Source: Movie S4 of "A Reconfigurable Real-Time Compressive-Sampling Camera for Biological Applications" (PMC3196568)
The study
The authors build a camera around a randomly addressable 64×64-pixel CMOS sensor. It reads a chosen region of interest at high speed while slowly scanning the whole field, and can move that region during recording. They test it on live, nearly transparent water fleas (Daphnia), filming the heart and blood cells.

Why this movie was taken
It is the slow, whole-field half of the blood-cell recording, made through a 40× objective under white light, with no fluorescent marker. The text describes differential images: each frame minus the adjacent one, so bright pixels mark change and unchanging parts stay dark. One 64×64 panel. Each full frame is built row by row, at 24.6 frames per second (about 41 ms apart), with playback at 25. The text mentions red pixels marking blood cells, but the two frames supplied look greyscale. Many file frames are repeats (796), so file timing may not match real time. No clock or scale bar is visible in them, and no pixel size is given.

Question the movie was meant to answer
Can blood cells be seen in the full field at this frame rate, and where and how do they move?

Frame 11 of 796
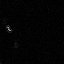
A water flea pumps its blood, the hemolymph, through an open circulation. In Daphnia generally, a small dorsal heart takes in hemolymph through paired openings called ostia and ejects it toward the head, several times a second (PMC7552287). It then returns through body spaces and the double-walled carapace, guided by thin membranes rather than closed capillaries. Oxygen is carried by hemoglobin dissolved in the hemolymph (PMC2678976), so the drifting cells are hemocytes, which serve mainly in immune defence and also act as natural tracers of flow. The recording asks whether unlabelled cells can be followed across the whole field, and along what paths.

At this moment one hemocyte, probably, is crossing an otherwise quiet region: a compact, two-lobed patch of strong change is what a refractile cell would leave by shifting a short distance between images. It was first seen near one edge and has travelled nearly half the field's width on an oblique path, by steps that grew several-fold, so the flow has a clear heading here, although not yet one that can be placed relative to head or tail. Weaker patches lie roughly in line with it and may be slower or out-of-focus cells sharing a flow lane. The surrounding tissue is nearly dark, so it is holding still, and no beating heart wall or limb is evident. Cells at rest would be equally dark, so this is not a cell count.

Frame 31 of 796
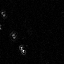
The hemolymph is carrying hemocytes along a common course: the strongly changing cell seen earlier moved on along its heading and left at the side margin, and after a few images without a sharp cell another entered at the upstream edge and followed the same heading. Three cells now lie roughly in line, with a fourth beside them at the field margin, so the channel is probably a lacuna wider than one cell. This supports the earlier guess of a shared lane.

Movement also looks uneven. The new cell's first steps shorten to less than half, and now several cells show paired lobes at once, including one that had been only a faint, slowly advancing patch. Simultaneous strengthening suggests a surge driven by the heartbeat, but the heart is not visible, and one such moment cannot show a rhythm. The gap between sharp cells is not itself evidence of slower flow, since cells may simply be absent or out of focus. The rest of the field stays quiet, so the animal itself is not shifting.

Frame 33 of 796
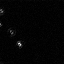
The hemolymph is sweeping all four hemocytes the same way at once, as expected for passive cells carried in bulk flow; cells crawling on their own would not share a heading over so short an interval. The three in line keep their order, and the one at the margin advances alongside them, which strengthens the case for a lane wider than one cell.

Their speeds differ, however. The rearmost hemocyte travels farthest, the middle one less and the leading one least, so the gaps narrow. The current probably slows downstream where the lacuna widens, or the front cells are nearer a wall or turning out of the focal plane.

The rearmost cell's paired lobes have also drawn together, hinting that the surge is easing, though a focus change could do the same. The middle cell's lobes hardly change, so a common slowdown is not established, nor is any link to heartbeat.

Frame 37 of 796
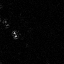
The hemolymph has surged, probably on a push from the heart, and the hemocytes are carried along with it. The two hemocytes fully in view first advance by small, nearly equal steps, then both jump more than twice as far on the same heading. Their paired lobes also spread apart as they jump. A skipped image could exaggerate the jump, but the wider lobes independently point to faster flow. Because both cells speed up together, a change in the current explains this better than either cell turning or shifting focus, though the heart is still out of view and pressure from limb or gut movements could add to it.

The spacing between these two cells barely changes, so the downstream slowing I proposed is not supported here, and the easing of the surge I suggested did not last. The other two cells are dimmer and cut off at the field margin, probably leaving, so their speeds cannot be compared fairly. The surrounding tissue stays almost still.

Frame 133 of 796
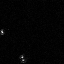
The hemolymph is carrying hemocytes through this stretch of lacuna only sparsely. The group of four leaves at the downstream margin, and a lull follows in which only dim, broad patches, probably out-of-focus cells, stir at the upstream corner. A lone hemocyte then enters at the upstream edge, crosses to the margin and leaves, and after another lull two cells are moving.

The marginal cell is a new arrival: it appears at the side edge and advances by short steps, its lobes nearly merged, so flow is probably slow there. The cell entering upstream has lobes tilted and spaced much like those in the last surge, so it probably follows the same path at a similar speed. The lone cell ran on a parallel track closer to the margin, which supports a lacuna several cells wide.

Faint changes recur together at fixed spots beside the lane, during lulls and passages alike, roughly once every three to four distinct images. Such a repeat looks more like tissue flexing with a beat than like drifting cells. The heart is the likeliest source but is not in view, and sampling this coarse could disguise a faster rhythm.

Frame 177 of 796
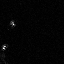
The hemolymph now carries one hemocyte along the established course in small bursts. It enters at the upstream edge and takes long and short steps by turns, its signal dimming about every third image, and gains only about a quarter in average pace on the way to becoming the farther of the two cells now in view. The hemocyte ahead of it, the one entering in the previous frame, crossed the same stretch nearly three times as fast, with lobes widely parted. Repeated bursts fit flow pulsed by the heart, which is out of view. The difference between the two cells suggests that position matters too: the slow one runs along the outer edge of the lane, perhaps close to a wall or at another depth.

A second hemocyte has come in at the side edge near the upstream corner and moves inward by short, nearly equal steps, its lobes tilted across the first cell's heading. A side stream therefore probably joins the lane, or the flow curves around tissue. Its next steps should tell whether the paths converge.

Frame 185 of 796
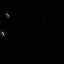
The hemolymph is carrying the two hemocytes along neighbouring streams that come to run nearly parallel. The one that entered at the side can be followed step by step: it moves inward from the margin, then bends sharply onto almost the same heading as the cell ahead, and its lobes swing round to match. A side inlet that turns into the main course explains this, perhaps around a block of tissue between the two. The follower stays on its own track nearer the margin, so the streams run side by side here without visibly mixing, and the lacuna is probably broad or divided by thin membranes or pillars.

The follower also travels roughly half as far again as the leader, closing the gap, so a marginal position does not mean slow flow here, as I had suggested. Its steps lengthen as it rounds the bend, while the leader's go on alternating between short and long, so the gain belongs to the follower's position more than to a shared surge.

Midway the leader's lobes part while the follower's nearly merge, so lobe spacing gives no evidence of a shared pulse; tumbling or focus probably affects it too. The surrounding tissue stays mostly still.

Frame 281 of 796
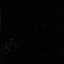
The hemolymph keeps delivering hemocytes sparsely. The two cells tracked before leave at the margin and the field goes quiet for about a dozen images, then three sharp cells pass: one crosses from the upstream edge to the margin, a second creeps along the side margin by short steps, and a third crosses behind it. Each can be followed throughout, and both crossing cells take their longest steps toward the downstream end, which supports a persistent channel with faster flow there.

Before the third cell has gone, broad, dim, streaky patches several cells wide appear at the upstream corner and shift inward along the side inlet. One now lies about where that inlet meets the lane. Drift along the inlet fits out-of-focus hemocytes better than tissue flexing. They fade in some images and return, as slow cells moving in bursts would, though changing focus could do the same.

Weaker changes also recurred at the same mid-field spots several times, both while cells were moving and while none was. Slight flexing of tissue beside the lane still explains these, but no heart, gut or limb is visible to show what pulls on it.

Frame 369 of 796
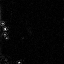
The hemolymph brings a fresh cluster of hemocytes along the side of this lacuna after several sparse passages. One sharp hemocyte crosses first, its two lobes so far apart that it could pass for two cells, while dim, banded patches drift slowly along the lane behind it. In turn, two of these patches tighten into compact paired lobes as they near the margin, and then leave. The patches were therefore hemocytes at another depth, slow for most of the way and probably near a wall, so the lacuna is deep as well as broad.

Two further hemocytes then come in by the side inlet, one behind the other, bend into the lane and speed up. The four bright spots beside the margin are these two cells, each moving farther than its own width between images and so leaving two separate spots. The follower quickens about two images after the leader, on reaching the same stretch, so place matters and not only a shared surge. Another hemocyte is arriving at the upstream edge.

Faint changes recur at the fixed mid-field spots, so slight tissue flexing remains likely there.

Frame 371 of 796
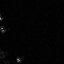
The hemolymph carries this hemocyte cluster on along the margin, and each of the two fast cells arrives where its pair of spots pointed. The leading one has reached the field's edge and the second, now a close pair of lobes, lies behind it, both having moved by nearly equal steps as expected for shared bulk flow.

The hemocyte that was entering behind them has also moved inward on a similar heading, but by less than half as far. It was cut off at the edge before, so its step may be underestimated, and it is still in the upstream stretch where cells have tended to move more slowly.

In it and the second marginal cell, the paired lobes are now close together, so the current may be easing after a surge. However, the second cell travelled well over its lobe spacing between views, so the lobes record only part of the interval and cannot establish slowing.

The faint rings upstream shift roughly the same way, supporting out-of-focus hemocytes in a deep lacuna. Mid-field changes have faded, so no tissue flexing is evident.

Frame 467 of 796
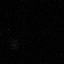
The hemolymph has returned to sparse delivery. The last cell of the cluster crosses with lengthening steps and leaves. A lull of nearly twenty images follows, with only dim patches stirring at the upstream corner, and then a hemocyte creeps along the side margin, sharpening before it exits. Next a sharp hemocyte crosses the whole lane, taking its longest steps near the margin, so flow is brisk when a cell passes. Clusters and lone cells sharing this course fit uneven spacing in the blood better than a change in circulation, although slowed cells would also darken.

A faint, banded patch several cells wide now lies in the lane, well upstream of where that hemocyte left. It stays nearly in place over several images, brightening and fading, as a slow cell far out of focus would, but local tissue flexing remains possible.

Away from the lane a minute speck drifts slowly across many images on a roughly parallel heading, so something also moves out there, perhaps a fine particle in another fluid layer or in the surrounding water. The speck beside the channel that never moves is probably a noisy pixel. Weak changes at the fixed mid-field spots recur several times.

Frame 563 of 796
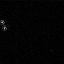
The hemolymph ends this interval carrying one hemocyte along the downstream margin. Its two ringed lobes are a single cell in two positions: it came in at the upstream corner by the side inlet, moved inward with lobes tilted across the main heading, turned where the inlet meets the lane and then ran down the lane. This repeats the turn made by an earlier cell in the same place, so the inlet and its bend are lasting features of the channel. Its steps still vary, one almost vanishing in the inlet before the next lengthens.

Earlier, the faint banded patch drifted slowly downstream, narrowed to a compact bright spot and left at the margin. It was therefore one hemocyte, at first far out of focus, rather than flexing tissue. A sharp cell that crossed afterwards covered the same stretch in less than a third of the time, so cells at different depths probably travel in faster and slower layers.

Separate weak changes at the fixed mid-field spots come and go together about every three to four images, again suggesting slight flexing in time with a beat whose source is not in view.

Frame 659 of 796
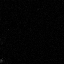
The hemolymph shows its longest lull so far: the brisk hemocyte leaves and no sharp cell follows for nearly fifty images, more than twice any earlier gap. Flow has not simply stopped. Dim, broad patches, probably out-of-focus hemocytes, move along the side inlet early in the lull and again at its end, where one is now cut off at the margin, and between them tiny specks outside the lane keep drifting along roughly the lane's heading. The blood is therefore probably poor in cells at the focal depth for the moment. A short pause in the middle cannot be excluded, since cell-free plasma is invisible in difference images and the specks need not be in the same space.

Faint mid-field changes return several times at their fixed spots. One return coincides with a straight bright strip along the field's side edge, which suggests a slight image shift or a readout error, but the other returns come without a strong strip, so local tissue flexing remains the likelier cause of most. No heart, gut or limb movement is visible to settle this.

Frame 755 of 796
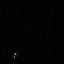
The hemolymph resumes carrying sharp hemocytes after the long lull. A single cell crosses first, then two arrive together, then another with widely parted lobes. After a second quiet spell, one cell is now crossing another part of the channel. Flow is running whenever a cell is seen, so uneven cell supply still explains the lulls best.

The two that arrive together come by different routes: one from the main upstream edge, the other by the side inlet, its lobes tilted across the main heading until it bends. They meet in the lane and leave nearly abreast, so both inlets feed one broad course. There the cell farther from the margin moves about half as far again per image, which fits faster flow along its track.

The next cell has a dim companion whose two faint spots are separated by almost exactly the same distance and direction. Probably a smaller or out-of-focus hemocyte is being carried in the same current, though an optical ghost would match too.

The current cell's lobes lie closer together and tilt the other way, consistent with slower flow and a bend in the lacuna; one difference image cannot confirm either.

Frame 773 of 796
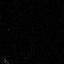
The hemolymph carries one hemocyte around a bend and then speeds it downstream until it leaves at the side margin. The movement I could only suggest from its closely spaced lobes is now supported: the rear lobe falls where the front lobe was one view earlier, so the cell makes two short steps, the second swinging toward the main heading. Its lobes then part to more than twice their first spacing while its steps lengthen several-fold, with one shorter step among the longer ones.

This one cell shows that speed changes along the path. Earlier cells also gained speed over the same stretch, those on the main course typically doubling their steps between the upstream and downstream parts of the lane, so position is a large part of the cause: the lacuna probably narrows, or the joined streams crowd into it. The uneven steps leave room for a heartbeat pulse on top. Its last view is cut off, so any later slowing is unknown.

After a brief lull, a broad, dim, banded patch appears near the upstream corner, with a fainter one farther inside the field. They are probably out-of-focus hemocytes arriving at another depth, but their heading is not yet readable.

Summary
In Daphnia generally, the heart drives hemolymph through open, membrane-guided spaces, and drifting hemocytes trace the flow. Here hemocytes follow a persistent oblique lane along one side of the field, fed by a main upstream stream and a side inlet, while most other tissue stays nearly still. Times are file frames, because the real interval between images is uncertain.

Frames 1–11 show a lone hemocyte crossing. By frames 31–33 four share a heading, and by frame 37 two jump forward together, as a surge in bulk flow would carry them. Delivery is then sparse (37–281). At 169–185 one cell enters by the side inlet and bends alongside another. Broad patches drift in from about 253, and two sharpen into cells before leaving by about 350. A pair of inlet cells passes at 357–371, singles follow (371–563), and frames 567–665 are the longest lull, although dim patches still move then. Sharp cells return at 667, including two that arrive by different inlets and merge (681–695). By 773 another has rounded a bend, sped up and left. The heart is never seen.

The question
The movie largely answers it. Moving hemocytes are visible without label, about thirty passages in all, and most sharp ones can be followed from image to image. Nearly all keep to the lane on a repeated heading; those from the side inlet bend to join it (177–185, 361–369, 553–563, 687–693). Outside the lane only minute drifting specks and faint changes at fixed spots are seen. How they move is clear in relative terms: cells on the main course typically double their steps between the upstream and downstream parts of the lane. Lobe spacing often captures only part of the travel between images, and there is no scale, so true speeds are unknown. Stopped or defocused cells fade, so counts are incomplete. Anatomical flow direction remains unknown.

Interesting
Flow is probably pulsed. One slow hemocyte (141–191) brightens and dims about every three distinct images, and the companion high-speed recording, which by position follows this same cell, shows the signal rising and falling about eight times as it crosses. Fixed spots beside the lane flicker together every three to four images in some stretches (37–137, 385–565). If images were 41 ms apart, this would be about 7–8 beats per second, within the range reported for Daphnia (PMC7552287), but neither the interval nor the cause is established. Filming heart and lane together with true timestamps would test it.

Hemocytes speed up at the same place: one inlet cell quickens two images after another, on reaching the same stretch (365–369). A narrowing lacuna or joined streams explains this better than a shared surge alone. Mapping speed against position with plasma tracer beads would show which.

Hemocytes probably travel in layers. Banded patches that drift slowly and sharpen into cells (303–349, 461–503) are fairly certainly hemocytes at other depths, possibly slowed near a wall. Focal stacks with labelled membranes would show whether the layers are separated.

Hemocytes arrive unevenly, with clusters (31–37, 357–371) and lulls. The unevenness is certain, its cause is not: cells may be unevenly mixed, pause on tissue or pass out of focus. Raw images beside the differences would show stationary cells.

